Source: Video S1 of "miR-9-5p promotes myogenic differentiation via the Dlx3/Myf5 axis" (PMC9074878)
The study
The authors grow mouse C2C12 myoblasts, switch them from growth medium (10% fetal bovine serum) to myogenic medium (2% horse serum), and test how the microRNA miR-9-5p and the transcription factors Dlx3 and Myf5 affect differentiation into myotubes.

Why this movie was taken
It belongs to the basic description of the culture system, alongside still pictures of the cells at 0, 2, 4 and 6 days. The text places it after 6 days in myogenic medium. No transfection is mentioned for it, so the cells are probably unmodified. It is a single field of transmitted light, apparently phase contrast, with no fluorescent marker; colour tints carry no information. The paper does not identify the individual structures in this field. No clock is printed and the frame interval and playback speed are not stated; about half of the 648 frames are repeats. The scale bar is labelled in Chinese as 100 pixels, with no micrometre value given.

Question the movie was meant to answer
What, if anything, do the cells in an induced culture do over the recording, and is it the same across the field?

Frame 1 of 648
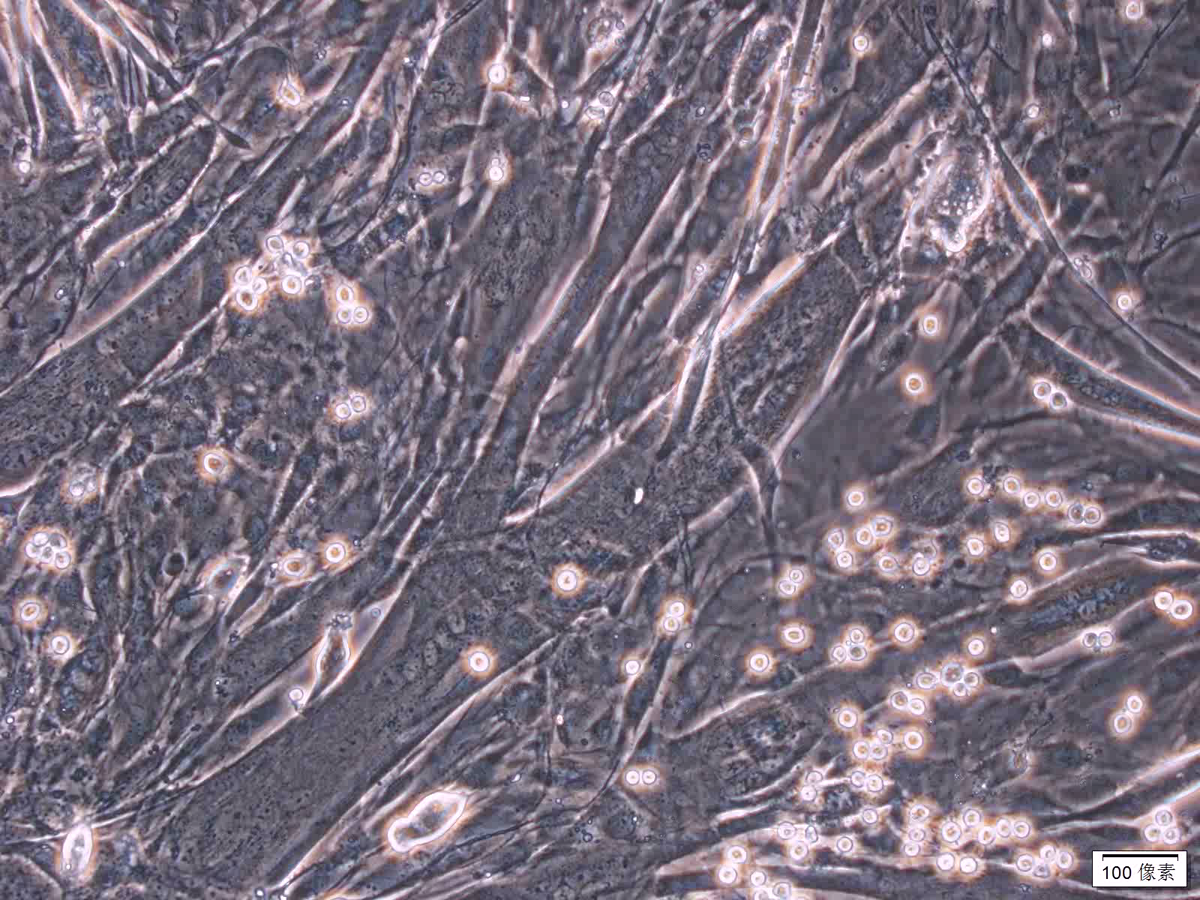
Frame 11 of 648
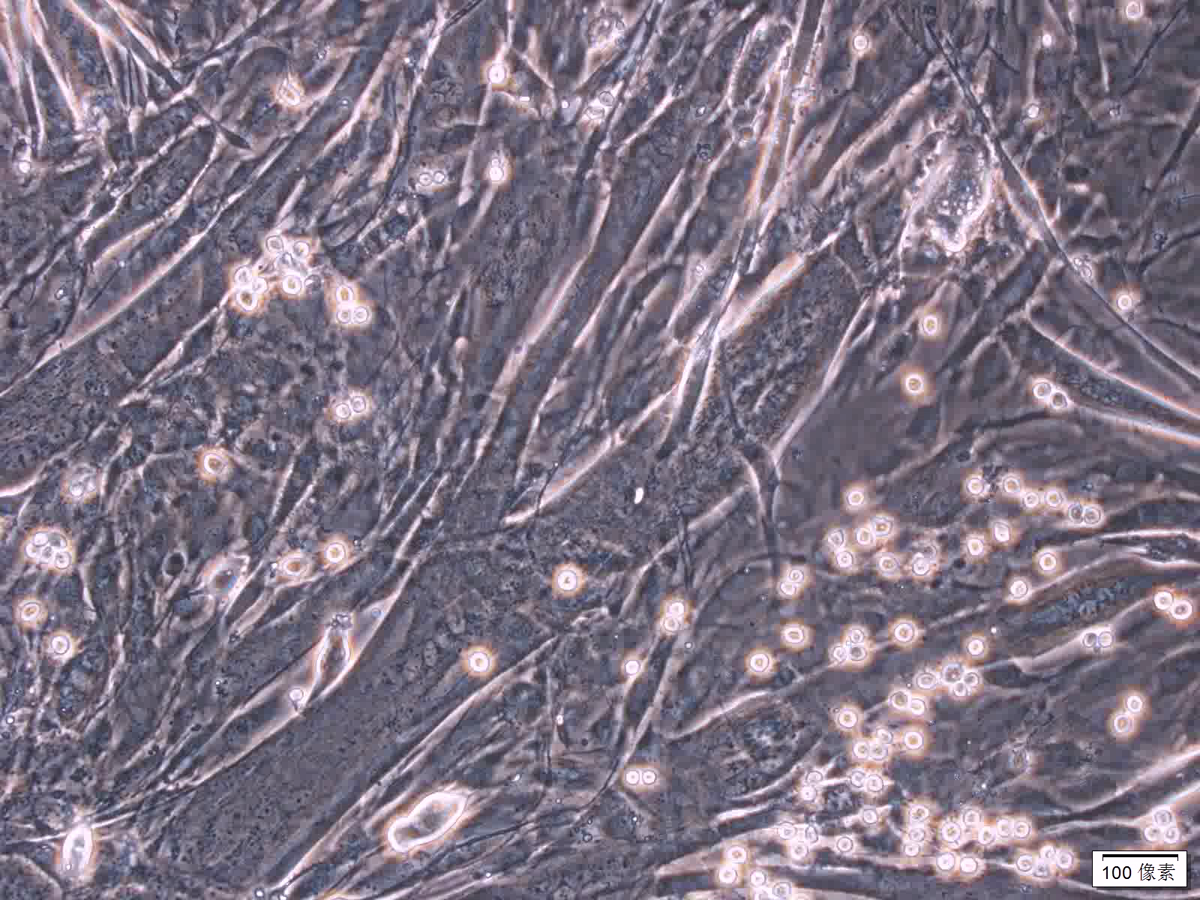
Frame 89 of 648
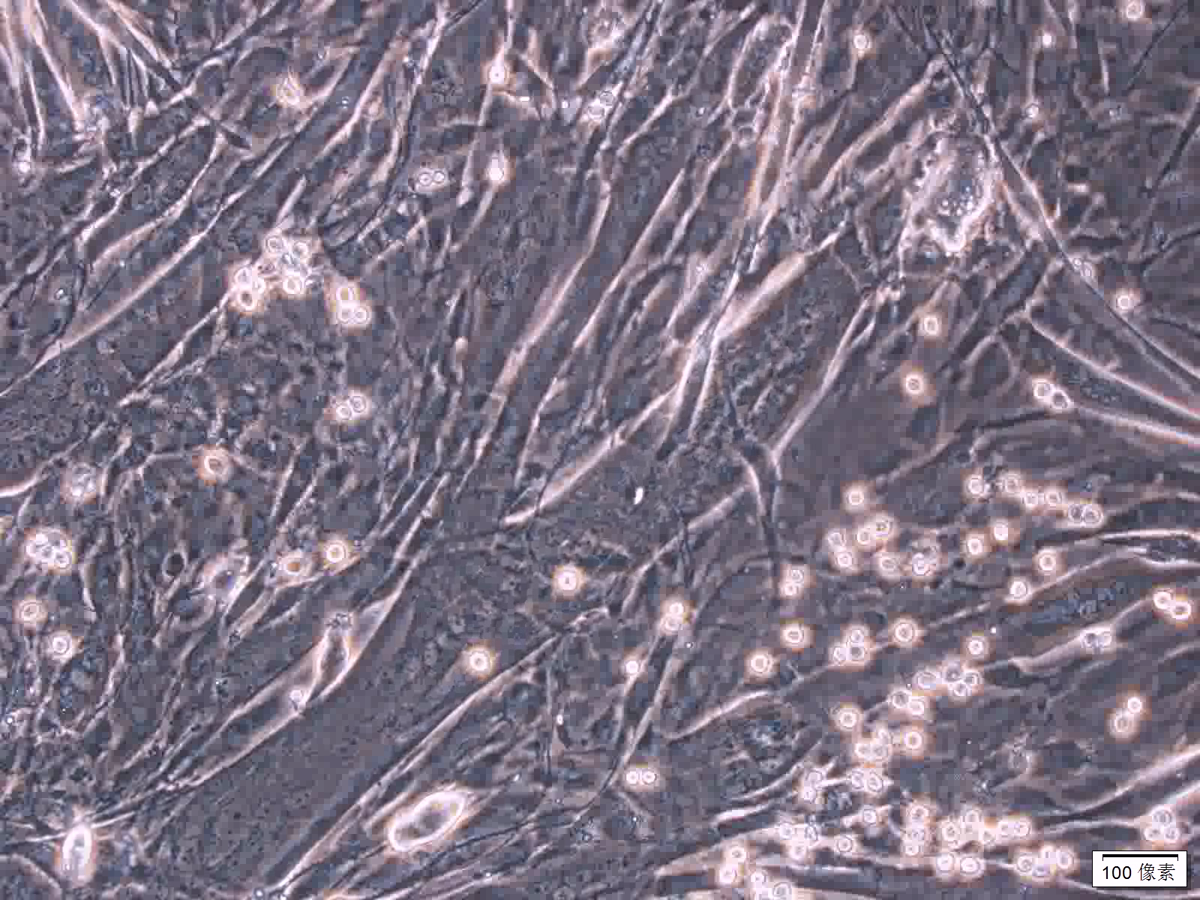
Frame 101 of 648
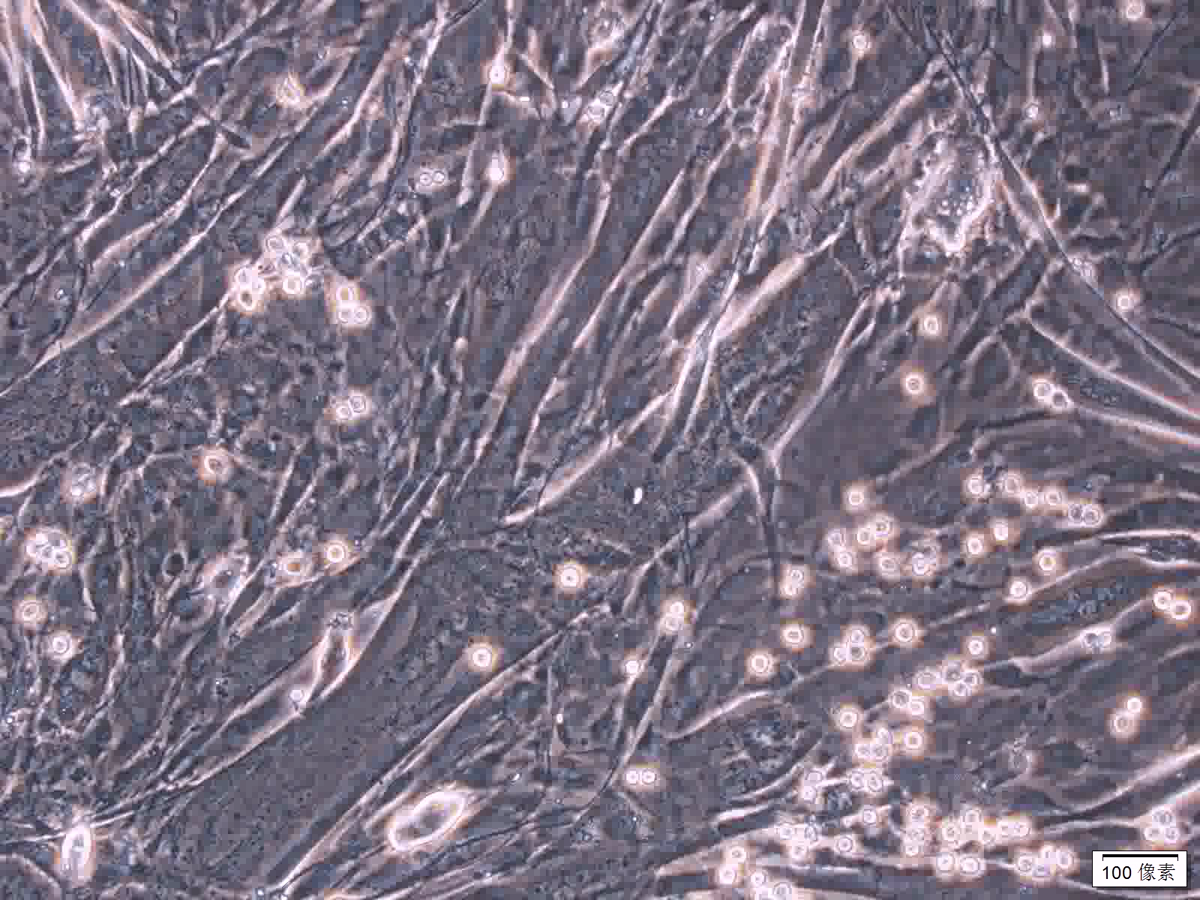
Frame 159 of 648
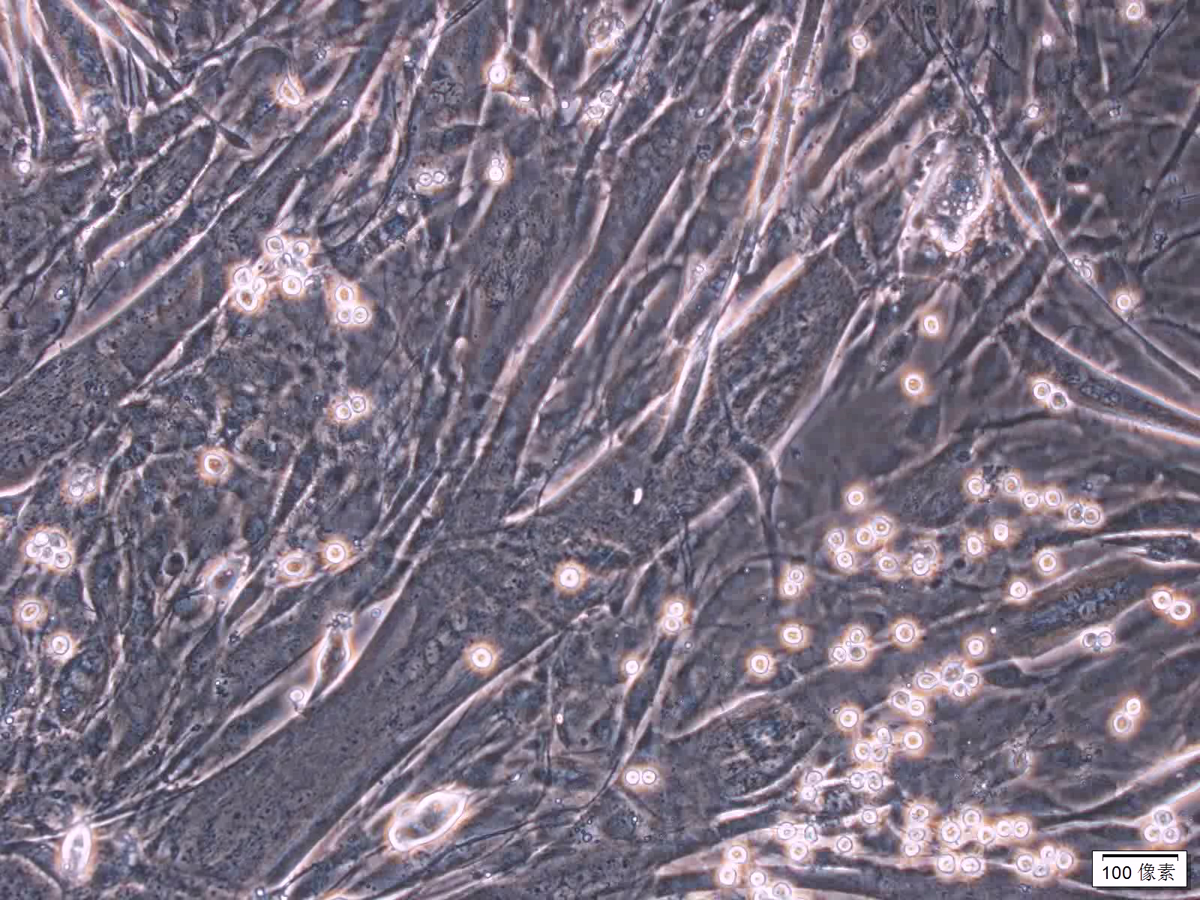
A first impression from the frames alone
One unstimulated myotube beats like a pacemaker for the whole recording, with no missed beat. Seen: about 66 twitches at about ten-frame spacing, each of similar size (fleck-to-rider distance falls about 4%) and each followed by full recovery, while round cells off the strap stay put. Established: skeletal fibres are normally driven by nerve, and C2C12 myotubes often need electrical pacing to contract robustly. Inference: this syncytium contains an intrinsic oscillator, either a membrane pacemaker or a store-calcium clock. The absence of skipped, doubled or summed beats argues against random firing. The mechanism cannot be read from phase contrast.

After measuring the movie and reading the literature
One cultured muscle fibre twitches without skipping
In one movie, one large muscle fibre in a dish, with no reported nerve or electrical drive, twitched 66 times without a skipped beat; its middle shortened and stretched its own ends, but what sets the rhythm was not tested.

What was not tested comes first: no calcium, voltage, drug, clock or control movie exists here, so the cause of the rhythm is open. The paper has one movie, and this is one tube.

The beat itself is real. Two round cells riding the strap and its upper texture each give 66 of 66 contractions, none skipped or doubled; the fleck, near the still point, gives 65 because one small beat fell under threshold. The movie refreshes its picture every ten frames, close to the beat period, so I tested whether compression made the rhythm. It did not: the beat slides about sixteen frames against that refresh, background patches stay still, and the strap's two halves move in opposite directions. No repeated segment was found.

The rhythm is steady but imperfect. The mean interval is 9.74 frames, with measured scatter of 3.0% to 4.5% depending on the point, against about 1% for a simulated perfect clock. Points on the same strap agree only moderately on single intervals (correlation 0.50-0.67), so much of that scatter is measurement error. The period also wanders, from 9.53 to 9.96 frames between groups of eleven beats; camera timing could add to this.

The contraction is uneven. A core of about 280 pixels shortens about 3%, locally about 6%, while both flanks lengthen and the far ends hardly move, in three of three thirds of the movie.

Several results narrow the first reader's account. One rider's rest position wanders by 1.5 pixels. Two of five tracked off-strap cells twitch faintly in step. Four of four patches on flanking strands move with the beat, within 0.3 frame. These may be pulled or electrically coupled, so 'one myotube' is an appearance.

Inference: spontaneous activity of the culture drives it. The authors call it self-contraction and describe no stimulation. Whether the source is this tube or a coupled neighbour is unknown. Contraction fills about half the cycle, so a noisy trigger with a long refractory period would also look regular; absence of skipped or summed beats does not prove a pacemaker. Hidden pacing is unlikely, not excluded. Membrane and store clocks cannot be told apart.

The source states the contraction in a sentence and a caption and measures nothing. The nearest opened paper reports regular spontaneous contractions of pig myotubes; others report spontaneous contraction in C2C12 and spontaneous spiking in mouse myotubes. What remains new is a set of numbers for one tube. Ordinary in kind; low interest.

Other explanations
1. Unreported field pacing that only this tube can follow (about 5%). For: near-constant period; immature tubes may not respond. Against: slow wander, none described, authors call it self-contraction. An unsteady frame rate could fake the wander, so not excluded.
2. Codec refresh or looped video (below 1%). Against: beat slides against the 10-frame refresh; no repeated segment; loose cells drift steadily.
3. Vibration or perfusion (below 1%). Against: opposite motion of the two halves and still background.
4. Pacemaker in a coupled neighbour, this strap following (about 25%, within the spontaneous 85%). For: 4 of 4 flanking patches move in step. Against: passive pulling explains the same. Sampling cannot separate them.
5. Acetylcholine-receptor activation. PMC6190753 cites it for activity below 0.5 Hz. Random openings should scatter more than seen, but feedback is not excluded; the rate here in Hz is unknown.
6. Noisy trigger with a long refractory period: contraction occupies about 4.8 of 9.7 frames, so regularity and lack of summation do not by themselves prove an oscillator. Not excluded; it would still be spontaneous.

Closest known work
Nearest: PMC4574010 (opened): 'regular spontaneous contractions' of porcine myotubes frequently observed in 2D culture, with movies. Same: regular aneural beating. Differs: species; passages read give no interval statistics or strain map.
PMC6555731 (opened): C2C12 myotubes can spontaneously contract after extended differentiation, with a movie. Same cell line; no timing in passages read.
PMC6190753 (opened): aneural primary mouse myotubes, spontaneous spiking around 5 Hz, later synchronised across the culture; reviews Na+, L-type Ca2+ and AChR sources. Electrical readout, other cells.
PMC5095645 (opened): rat myotubes, spontaneous action potentials with contraction, bursts partly synchronised.
PMC12717204 (opened): spontaneous twitching of C2C12 cultures at 3 weeks.
PMC4650824 (opened): C2C12 hardly contract robustly on their own under conventional culture, so this tube is uncommon rather than new.
PMC9074878 (source, opened): states self-contraction only.
Left as new: numbers for one tube (interval scatter, slow wander, core with stretched flanks). Ten title-and-abstract searches found no such plot, which is weak evidence of absence.

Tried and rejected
Codec refresh as source of the rhythm: present everywhere every 10 frames, but slides against the beat. Loop or splice: none found. Threshold timing: runs of almost exactly 10.0 frames came from 2-frame sampling (SD 0.29 even for a perfect clock), so template fitting replaced it. Propagation along the tube: unresolved. Other rhythms: only a 49.8-frame peak at the lowest allowed frequency, a band-edge artefact. A small blob at (368,110) moves but correlates only 0.25 with the beat; not pursued. Beat rate in Hz: not given, no clock. Syncytium boundary: not resolvable without a membrane or nuclear marker. First optical tracking run failed for memory and was repeated.

